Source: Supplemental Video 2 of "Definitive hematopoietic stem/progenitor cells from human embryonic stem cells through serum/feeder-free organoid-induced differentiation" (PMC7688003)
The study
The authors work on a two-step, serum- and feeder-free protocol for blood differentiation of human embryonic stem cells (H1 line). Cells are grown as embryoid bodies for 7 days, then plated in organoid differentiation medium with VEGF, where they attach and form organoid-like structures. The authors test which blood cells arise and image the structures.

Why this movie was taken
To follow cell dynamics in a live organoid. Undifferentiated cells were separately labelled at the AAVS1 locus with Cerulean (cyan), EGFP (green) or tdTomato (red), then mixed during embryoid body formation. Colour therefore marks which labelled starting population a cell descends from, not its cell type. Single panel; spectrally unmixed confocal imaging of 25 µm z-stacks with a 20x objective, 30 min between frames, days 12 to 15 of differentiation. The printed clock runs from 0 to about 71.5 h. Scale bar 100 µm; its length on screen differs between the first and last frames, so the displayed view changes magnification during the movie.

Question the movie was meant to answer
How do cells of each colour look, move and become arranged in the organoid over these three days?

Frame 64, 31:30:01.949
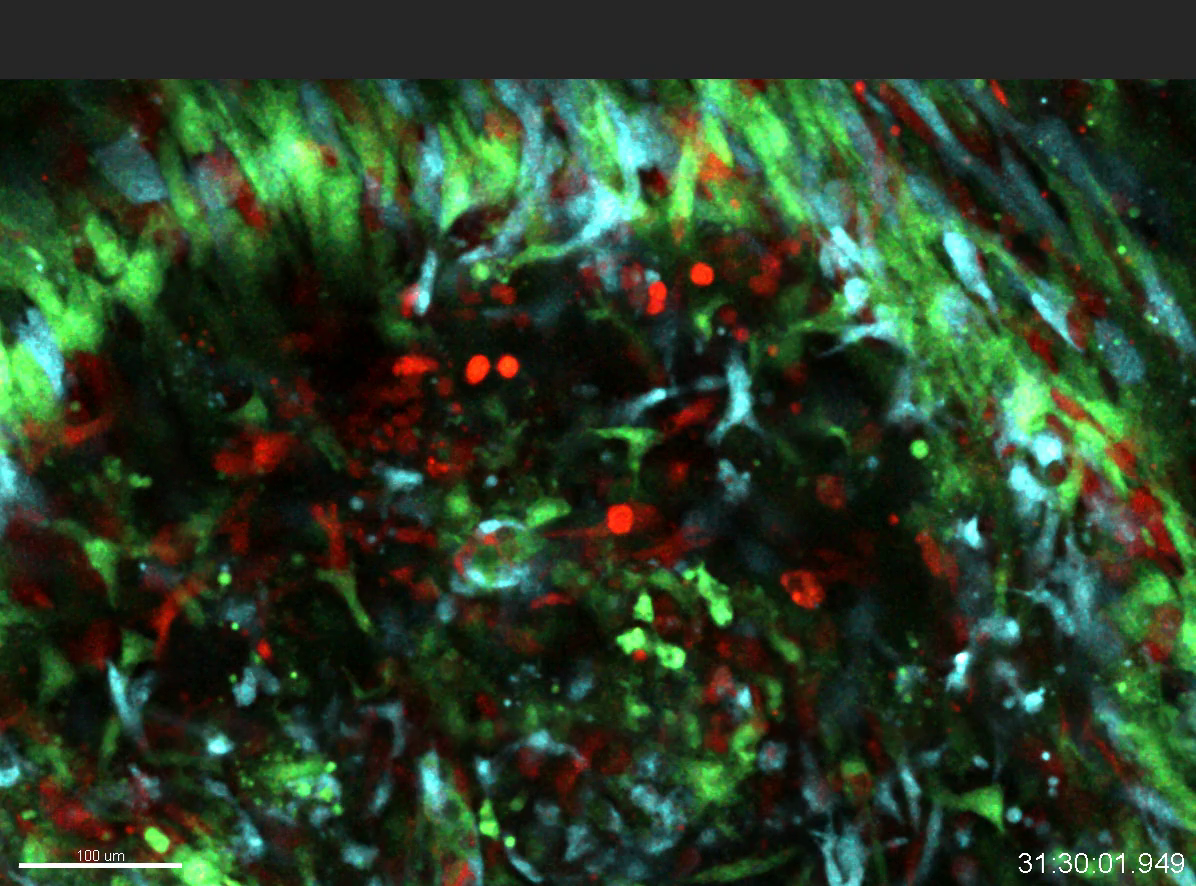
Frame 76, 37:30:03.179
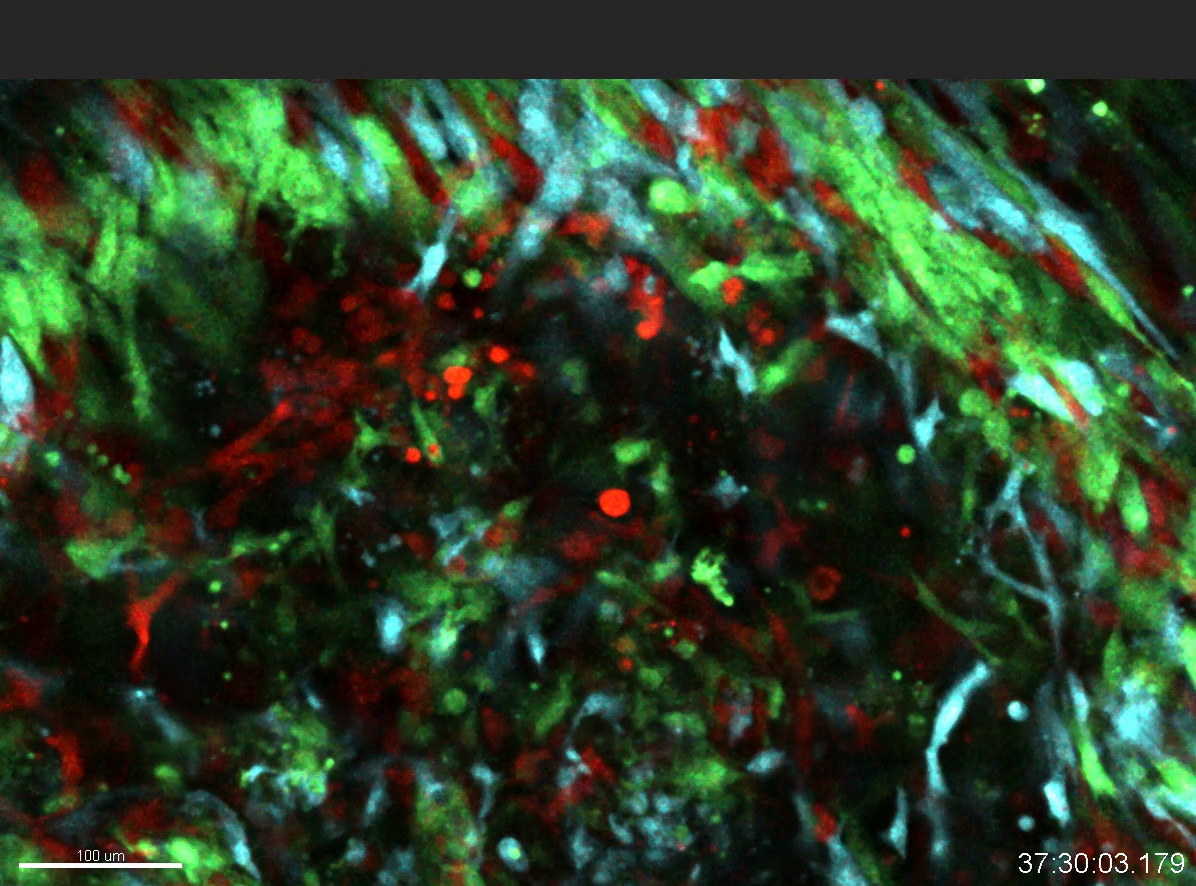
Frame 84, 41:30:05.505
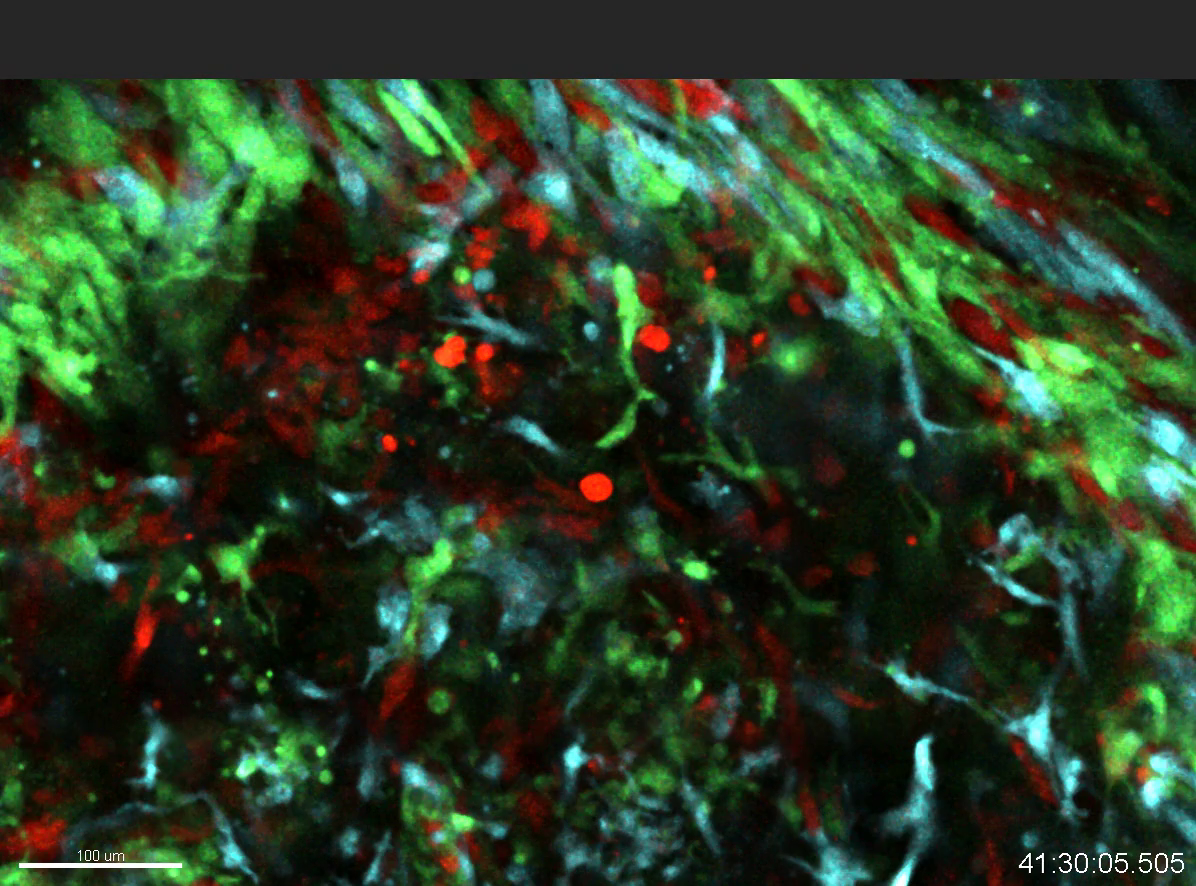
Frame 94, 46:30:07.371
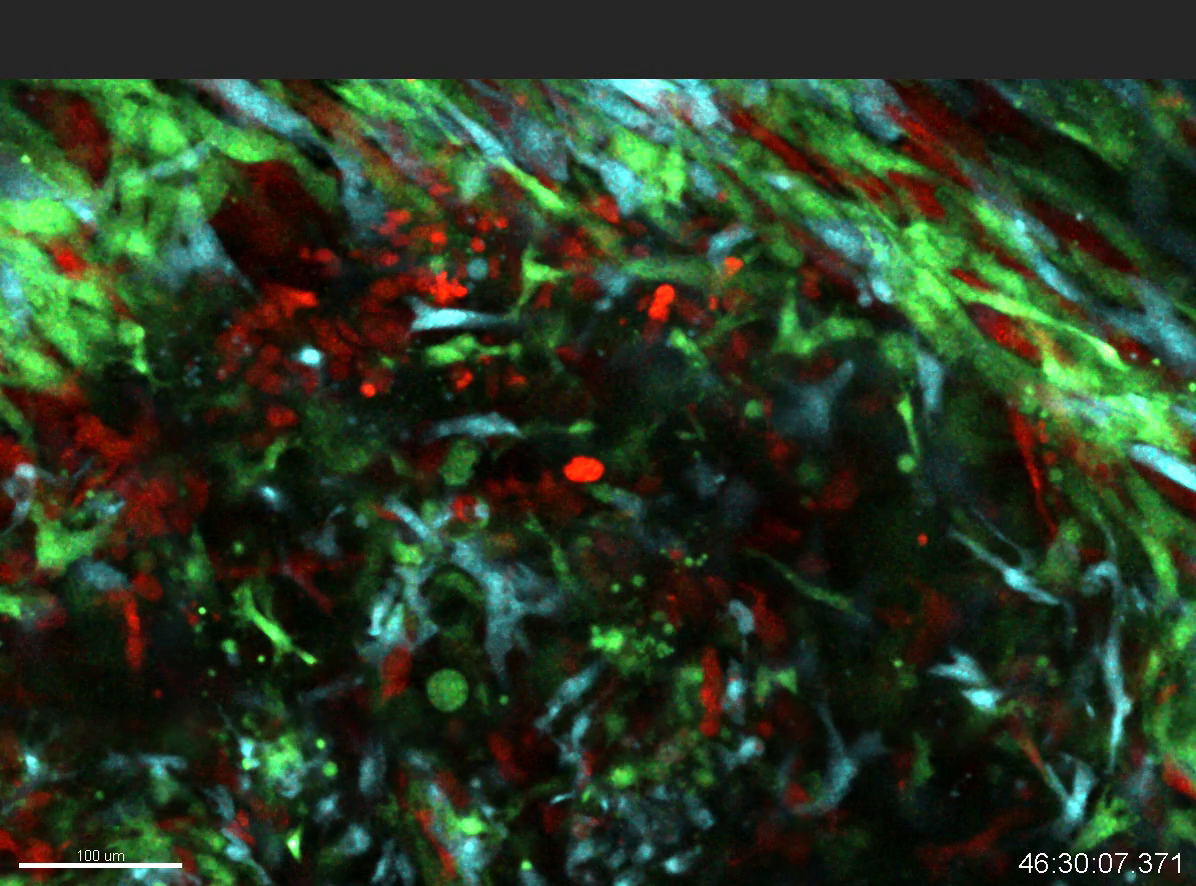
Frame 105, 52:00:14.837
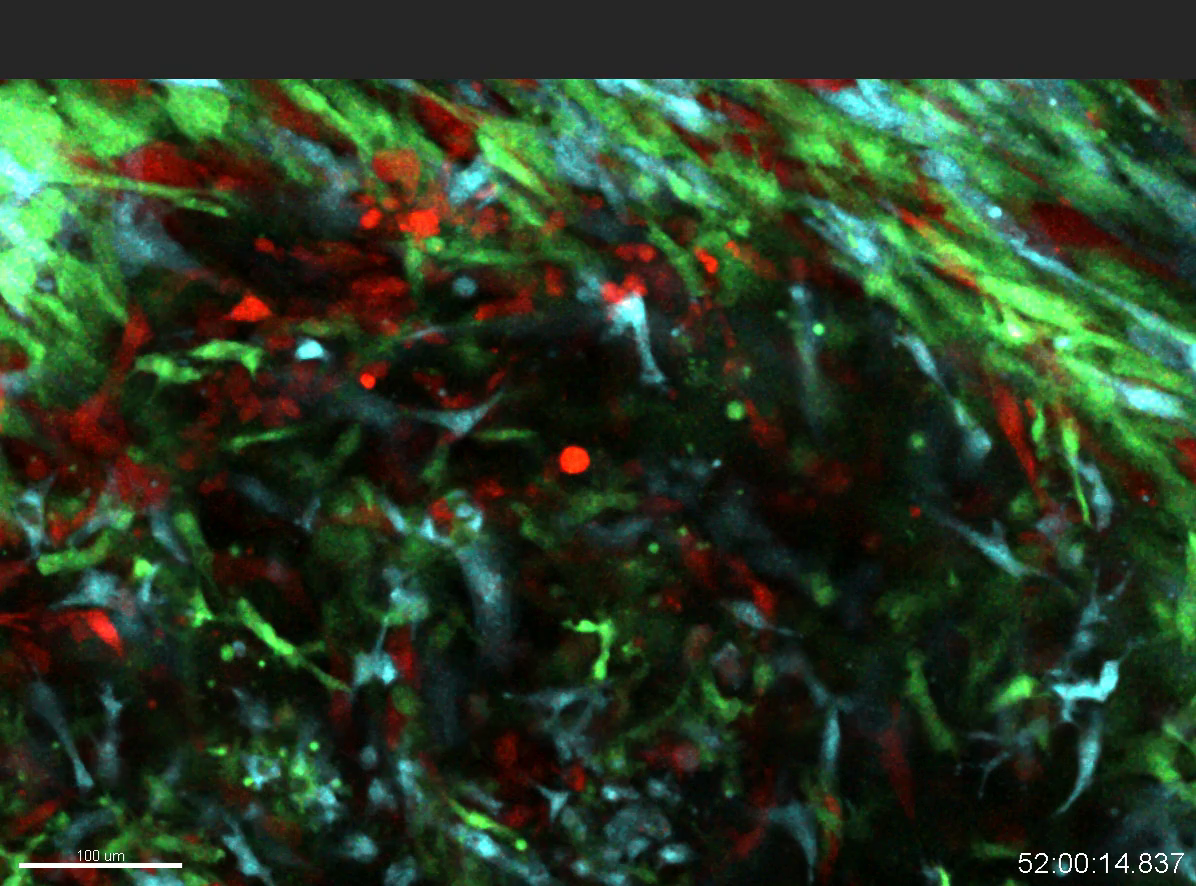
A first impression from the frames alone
Local accumulation of small round cells that are almost all tdTomato-derived, although all three labels mix elsewhere. Seen: a few dim round tdTomato cells at about 31 h become a broad field by 40-42 h, and the field is still there, resolved into many separate round bodies, at 67-71.5 h. EGFP and Cerulean cells pass through it mainly as spindles. Inference: descendants of one or a few tdTomato founders may expand locally, possibly as blood cells. Selective arrival in the slice or accumulating dying cells could give the same picture. The label reports ancestry, so a one-label patch is a clonality hint, not a cell type.

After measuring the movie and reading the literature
One-colour patch of round cells in blood organoid
In a blood-forming organoid grown from a mix of three colour-labelled stem cell populations, the round cells in one zone become mostly red while the spindle cells around them stay mixed; the source paper already reports such single-colour patches and reads them as offspring of rare founder cells.

What could not be tested comes first: no cell division was followed, there is no founder barcode or label swap, and no blood or death marker was imaged on this organoid. The clonal cause is therefore inference.

What is seen: in one zone inside the collar, tdTomato round cells form a broad field by about 36-42 h that remains, sharply resolved, at 67-71.5 h. At the last frame 26 of 41 round objects there are red, against 16 of 42 elongated objects in the same zone and 2 of 33 round objects in the lower interior. Round objects are redder than elongated ones in 11 of 15 frames tested, and redder than round objects lower down in 15 of 15; the frames are not independent. Bodies are about 8-10 um wide.

Two parts of the first account need narrowing. 'Almost all' is more than my counts show (63-72% at frames 110, 140 and 144), although the detector both misses crowded red cells and marks bits of green spindles. And the field does not start from a few cells at 31 h: 14 round red objects are already counted at frame 52.

Growth in cell number is uncertain. Red area doubles between frames 52 and 80 and one count rises from 14 to 33, but two other counts are nearly flat and the companion view of the same organoid shows only 0.141 to 0.198 in red area. Cells moving into the slab or gathering as the tissue flattens could account for part or most of it.

The clustering itself repeats. Round cells have same-colour neighbours more often than shuffling predicts in this movie (0.580 vs 0.354, n=88), in Video 4 (0.690 vs 0.463, n=243) and in Video 5 (0.729 vs 0.428, n=102). It holds for green and for cyan groups, though not significantly for the 13 cyan objects of Video 4. So it is not a red-only effect. I put one or a few local founders at 0.6; three colours cannot separate one founder from several.

The source paper already says this. Fig. 5 is titled and arrowed for single-colour clusters of spherical cells, and the Results cite Supplemental Videos 1-5, this movie included, for rare hemogenic endothelial cells followed by divisions. Its controls show no visible cross-talk and similar sorting of labels. Supplemental Fig. 4 was not supplied. What is left is approximate timing in one organoid, which is weak.

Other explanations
1. Redistribution: red round cells already nearby or at other depths collect or come into focus as collar and core flatten. For: red cells present from the start of MOESM8, small net rise there, nearly flat spot counts, red falls lower down while it rises here. Against: does not by itself explain one colour unless the source was already clonal. As main cause of the increase 0.3; untested.
2. Coarse patchiness from embryoid body mixing, with several red founders. For: not excludable with three labels. Against: elongated cells in the zone are less red (16/42 vs 26/41 at frame 144), though this contrast is weak in 4 of 15 frames. 0.25, overlapping the main reading.
3. Dying or rounded cells. For: small bright fragments are present; no death marker. Against: most bodies 8-10 um and the field persists over 30 h. 0.1.
4. Unmixing or display bias. Against: green and cyan groups elsewhere; HeLa control panels show no visible cross-talk. Sorted populations were 80.5-90.5% in gate, tdTomato lowest, so no sign of excess red purity. 0.05.

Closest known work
PMC7688003 (source, opened): same movie, same pattern, same clonal inference. Left over: only rough numbers and timing for this patch.
PMC6900974 (opened by keyword passages): Confetti mouse blood progenitors with colour as clone mark, read by flow cytometry and cultured-cell imaging; same logic, no organoid patches in the passages read.
PMC5469869 (opened by keyword; only an irrelevant hit, abstract seen): proliferation and intra-aortic cluster architecture in mouse; no colour mixing found.
PMC3338791 (title and opening only): mouse intra-aortic clusters.

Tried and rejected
Cell number growth: three measures disagree. A check gives round red objects 14, 17, 28, 33, 33, 26 at frames 52, 64, 84, 110, 140, 144; checks are nearly flat. No division rate is claimed.
Divisions by eye at 30 min: not possible.
Purity 'almost all': measured 63-72% at most late frames given, frame 123 gives 24/41; detector flawed in both directions, so not settled.
Round-versus-elongated contrast failed in 4 of 15 frames, including late frame 123 (p=0.51).
Global brightening rejected by the falling lower interior. A tdTomato-only effect rejected by green and cyan clustering in other movies.

